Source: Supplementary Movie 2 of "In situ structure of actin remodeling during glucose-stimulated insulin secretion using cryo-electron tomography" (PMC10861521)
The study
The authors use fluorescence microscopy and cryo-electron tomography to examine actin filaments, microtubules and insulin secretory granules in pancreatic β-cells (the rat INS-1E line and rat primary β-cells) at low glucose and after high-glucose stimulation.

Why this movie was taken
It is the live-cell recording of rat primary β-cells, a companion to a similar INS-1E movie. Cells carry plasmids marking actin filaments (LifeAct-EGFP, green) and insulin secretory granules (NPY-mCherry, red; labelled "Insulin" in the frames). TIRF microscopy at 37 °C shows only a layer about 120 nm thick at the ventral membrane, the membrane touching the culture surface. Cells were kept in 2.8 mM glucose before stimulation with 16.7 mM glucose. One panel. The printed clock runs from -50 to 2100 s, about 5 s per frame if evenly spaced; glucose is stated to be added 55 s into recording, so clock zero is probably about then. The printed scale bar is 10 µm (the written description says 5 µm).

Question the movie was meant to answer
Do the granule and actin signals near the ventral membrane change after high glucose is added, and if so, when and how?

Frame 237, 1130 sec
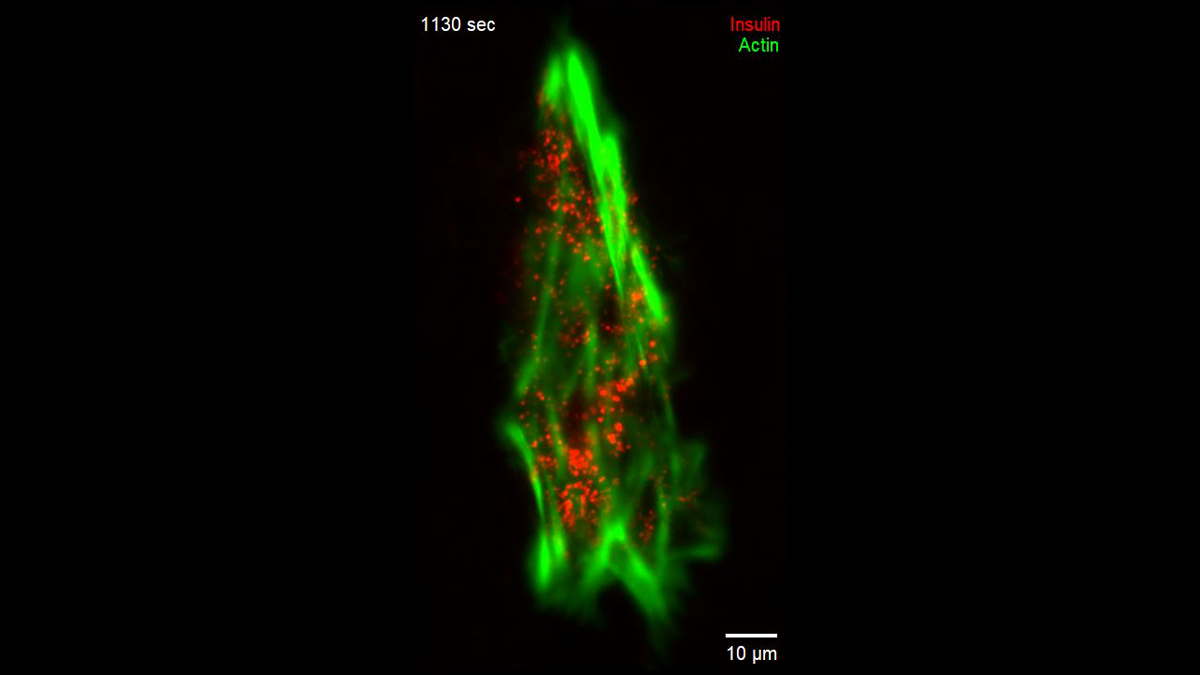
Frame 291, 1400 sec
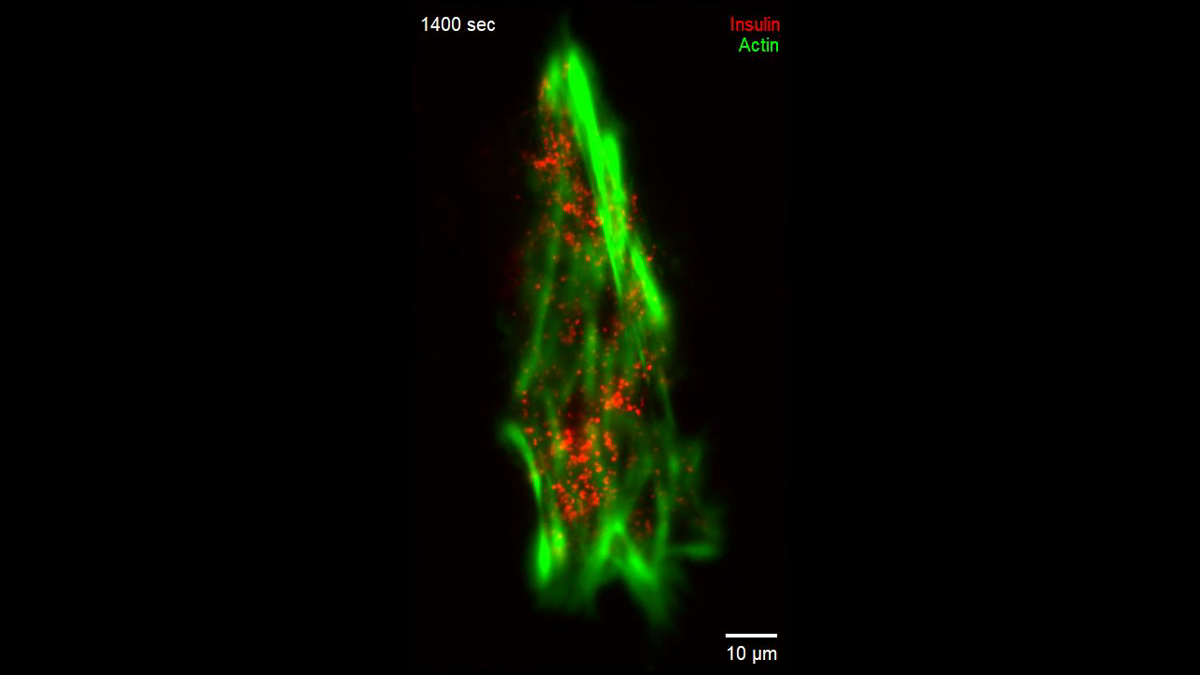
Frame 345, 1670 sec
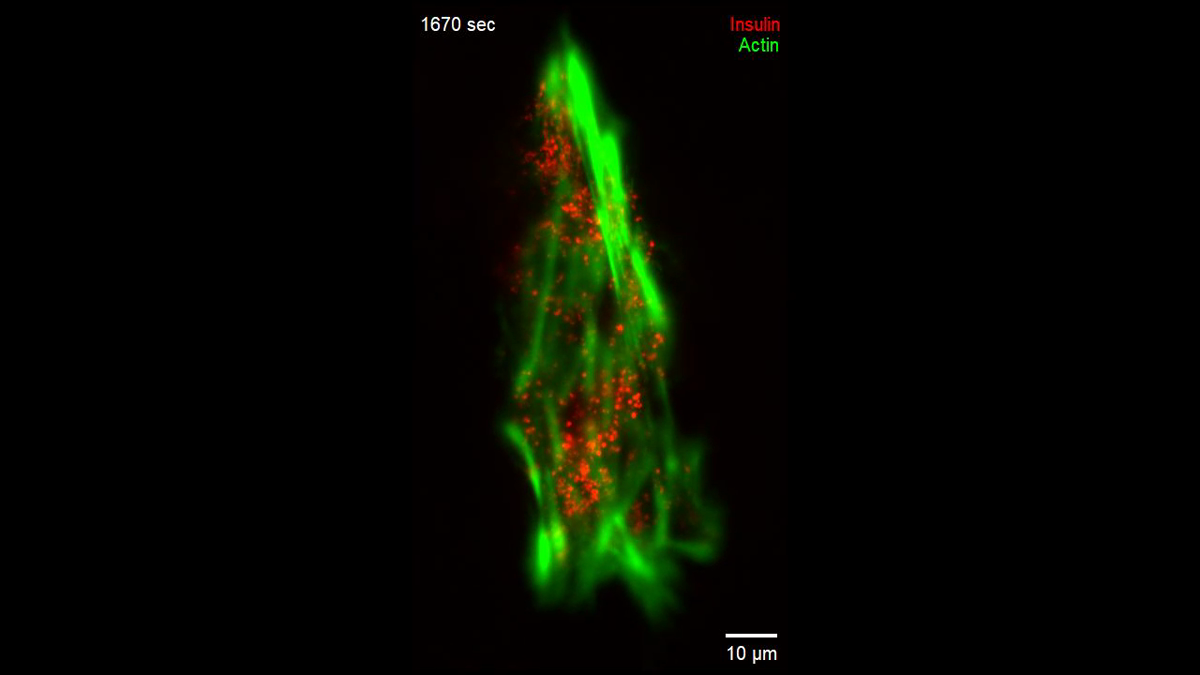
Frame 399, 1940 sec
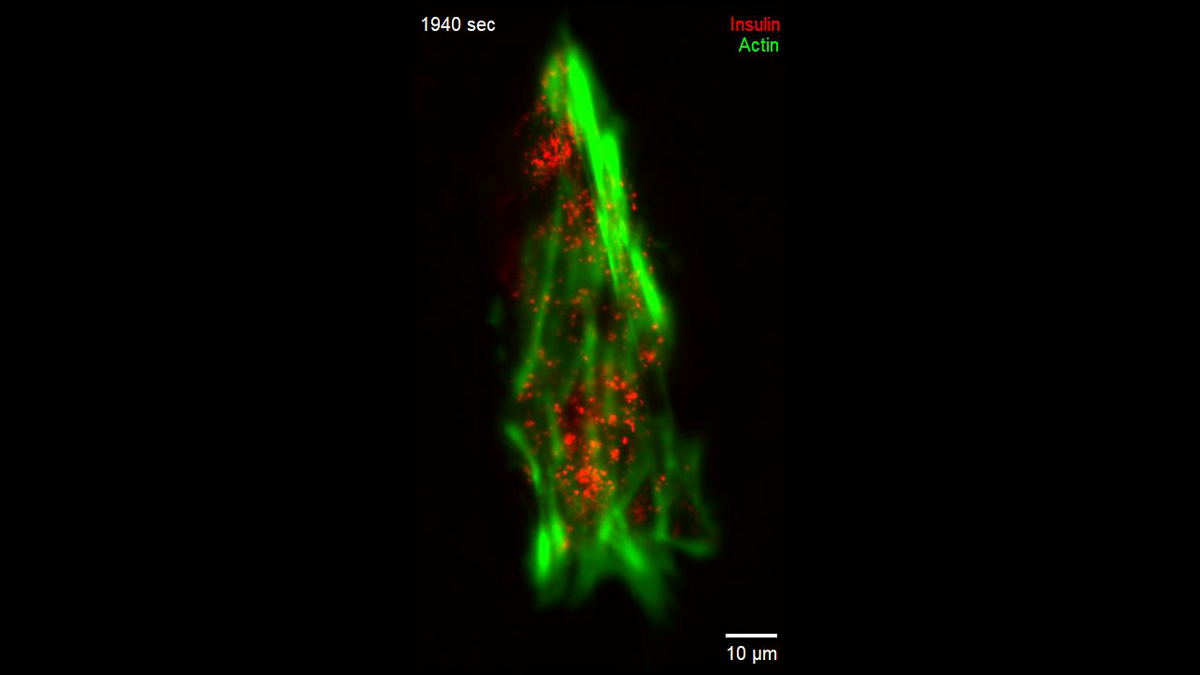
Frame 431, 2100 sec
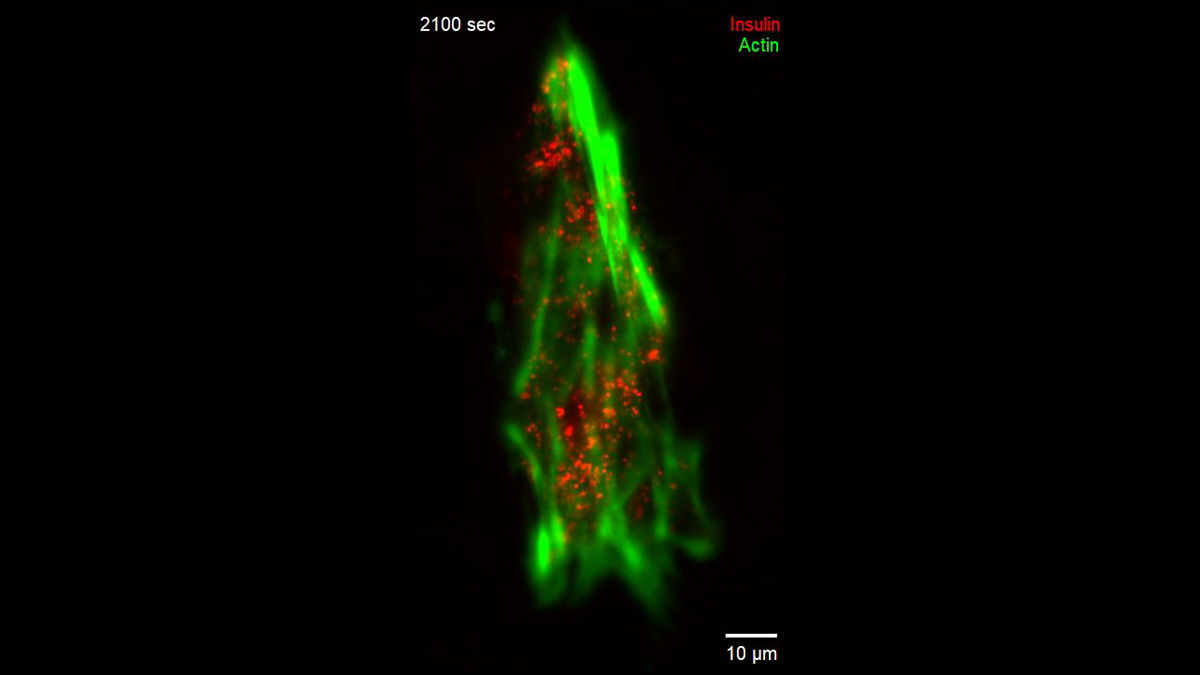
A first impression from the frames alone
A late, site-specific granule store forms at the cell tip before its actin bundle fades. Seen: the tip is nearly free of NPY-mCherry for the first 15 min or so. Puncta then line and overlap the small tip bundle from about 1015 s to the end, while the rest of the pool thins. Earlier notes put the LifeAct fade of that bundle after about 1250 s, so granule arrival precedes actin loss. This order is opposite to the simple idea that actin must clear before granules reach the membrane. Established: secretion sites in other beta-cells often lie near adhesions, and microtubule ends can deliver cargo there. Inference: a new delivery route or capture site opens at the tip, and arriving cargo or its tethers may contribute to local actin loss.

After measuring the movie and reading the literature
Insulin granules slowly fill one actin-rich cell tip
In one beta-cell, about 15 minutes after sugar was added, insulin granules began creeping along the side of an actin bundle at one tip and later over it while the rest of the cell lost granules, and the bundle's later dimming was no greater than that of many bundles that gained no granules.

What cannot be tested comes first: one site in one primary cell, no low-glucose movie, and no membrane, microtubule, adhesion or fusion marker. Cause, route and function are therefore inference.

The observation holds. The upper tip of this rat beta-cell carries a small actin bundle almost free of granules for about 15 minutes after glucose. Red signal there then rises about sixfold while the whole cell loses a third of its red signal. No other part gains as much. It is not drift or colour crosstalk, and the whole tip did not settle onto the glass, because its actin signal falls as red rises.

The proposed order is also right for the tip as a whole: red starts at 860-935 s, LifeAct turns down at 1195-1255 s. What does not follow is that cargo causes the loss. Bundles elsewhere turn down at the same time and by the same fraction, 0.83 against 0.84. Half of the 158 bundle-sized windows that gained no granules fade at least as much. The gap beside the large bundle gains as much red and loses little LifeAct. One measurement favours the first reader: the outer flank, filled first, fades more than average (0.75), starting just after granules arrive.

On a finer scale the granules enter by the outer flank. It fills before the bright core in all four row blocks and under all four zone definitions, by about 280-350 s. Core puncta become as dense as flank puncta only after 1400 s. This would suit dense actin slowing entry, but core signal begins before core LifeAct falls, so exclusion is partial, and the flank is also simply the cell edge. The gap's place in the order depends on how its border is drawn.

The likeliest account is slow spread from the neighbouring apical pool, partly from above the TIRF layer, since the apex regains total red after 1300 s. An adhesion capture site remains possible, but granule patterns at the tip last no longer than in the pool, so 'store' is too strong.

In the INS-1E movie, none of four corners fills late from empty. The source paper does not report the event; its plotted mean intensity falls, and its supplementary captions do not mention it. Fixed INS-1E cells already show granule accumulations beside adhesions and between dense actin fibres. What is left is a live, single-cell example of such a region filling: modest interest.

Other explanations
A) New capture site or microtubule delivery at an adhesion: for, only this tip gains so much and adhesions organise insulin secretion sites; against, tip persistence is no longer than in the pool. Untested; about 20%, could coexist. 

B) Cargo or tethers cause actin loss: for, granules precede the fade, the first-filled flank fades to 0.75 (only 28% of no-gain windows fade as much), and per-pixel fall rises weakly with red gain (rho 0.20); against, the gap gains as much red (+47 to +54) and keeps 0.91-0.95 of its LifeAct, early fall against early red is rho -0.13, fade is unrelated to red gain over 25 tiles (rho -0.01), and bundles at the opposite end fall to 0.25-0.5 while losing red. About 8%. 

C) Tip settling or focus: uniform approach rejected, since upper-core red rises 6.8 to 82 as LifeAct falls; a local change in membrane-granule spacing cannot be excluded without a membrane marker. About 10%. 

D) Drift, compression, bleed-through: rejected; about 2%. 

E) Cell-wide LifeAct bleaching or focal change may explain the fade only; the flat phase to 1200 s is not simple bleaching.

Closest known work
Nearest: PMC8918791 (opened, passages). Fixed INS-1E cells: cortical insulin granule accumulations lie next to focal adhesions, between actin fibres and outside dense ones. Same: granules beside a dense bundle. Left as new: in one living primary cell, such a region fills late from empty, flank before core, and granules do finally overlie the core, which differs. 

PMC10250740 (opened): review, hot spots as secreting adhesions; no such time course in passages read. PMC12803835 (opened): KANK1 positions granule fusion; no filling time course seen. PMC8635970 (opened): microtubules control secretion hot spots; release, not filling. PMC4195697 (opened): INS-1 granule motion after glucose, no gross actin change. PMC10641669 (opened): gross cortical actin loss not required for secretion. PMC6190647 (opened): chromaffin actin expansions carry vesicles within tens of seconds.

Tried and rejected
Drift, crosstalk, saturation and settling tested. My earlier order 'flank, gap, core' was withdrawn to 'flank before core' after varying the zone borders. My claim that core filling coincides with core fading is weakened: half-times 1475-1500 s and 1500-1575 s match, but red starts first. Core LifeAct is clipped in about 46% of core pixels: fade is 0.76 with all pixels but 0.83-0.86 without clipped ones. Threshold onsets for LifeAct (1405-1960 s) were set aside for breakpoints because the baseline wanders. Derivative cross-correlation was uninterpretable, largest at the window end (-0.6 at -350 to -400 s). Fade ratio against red level at 950-1150 s, rho 0.72 over 25 tiles, is opposite to cargo-driven fade but confounded by position. The 194 placebo windows overlap and are not independent. First background box covered the clock and first INS-1E corner boxes were misplaced; both replaced.

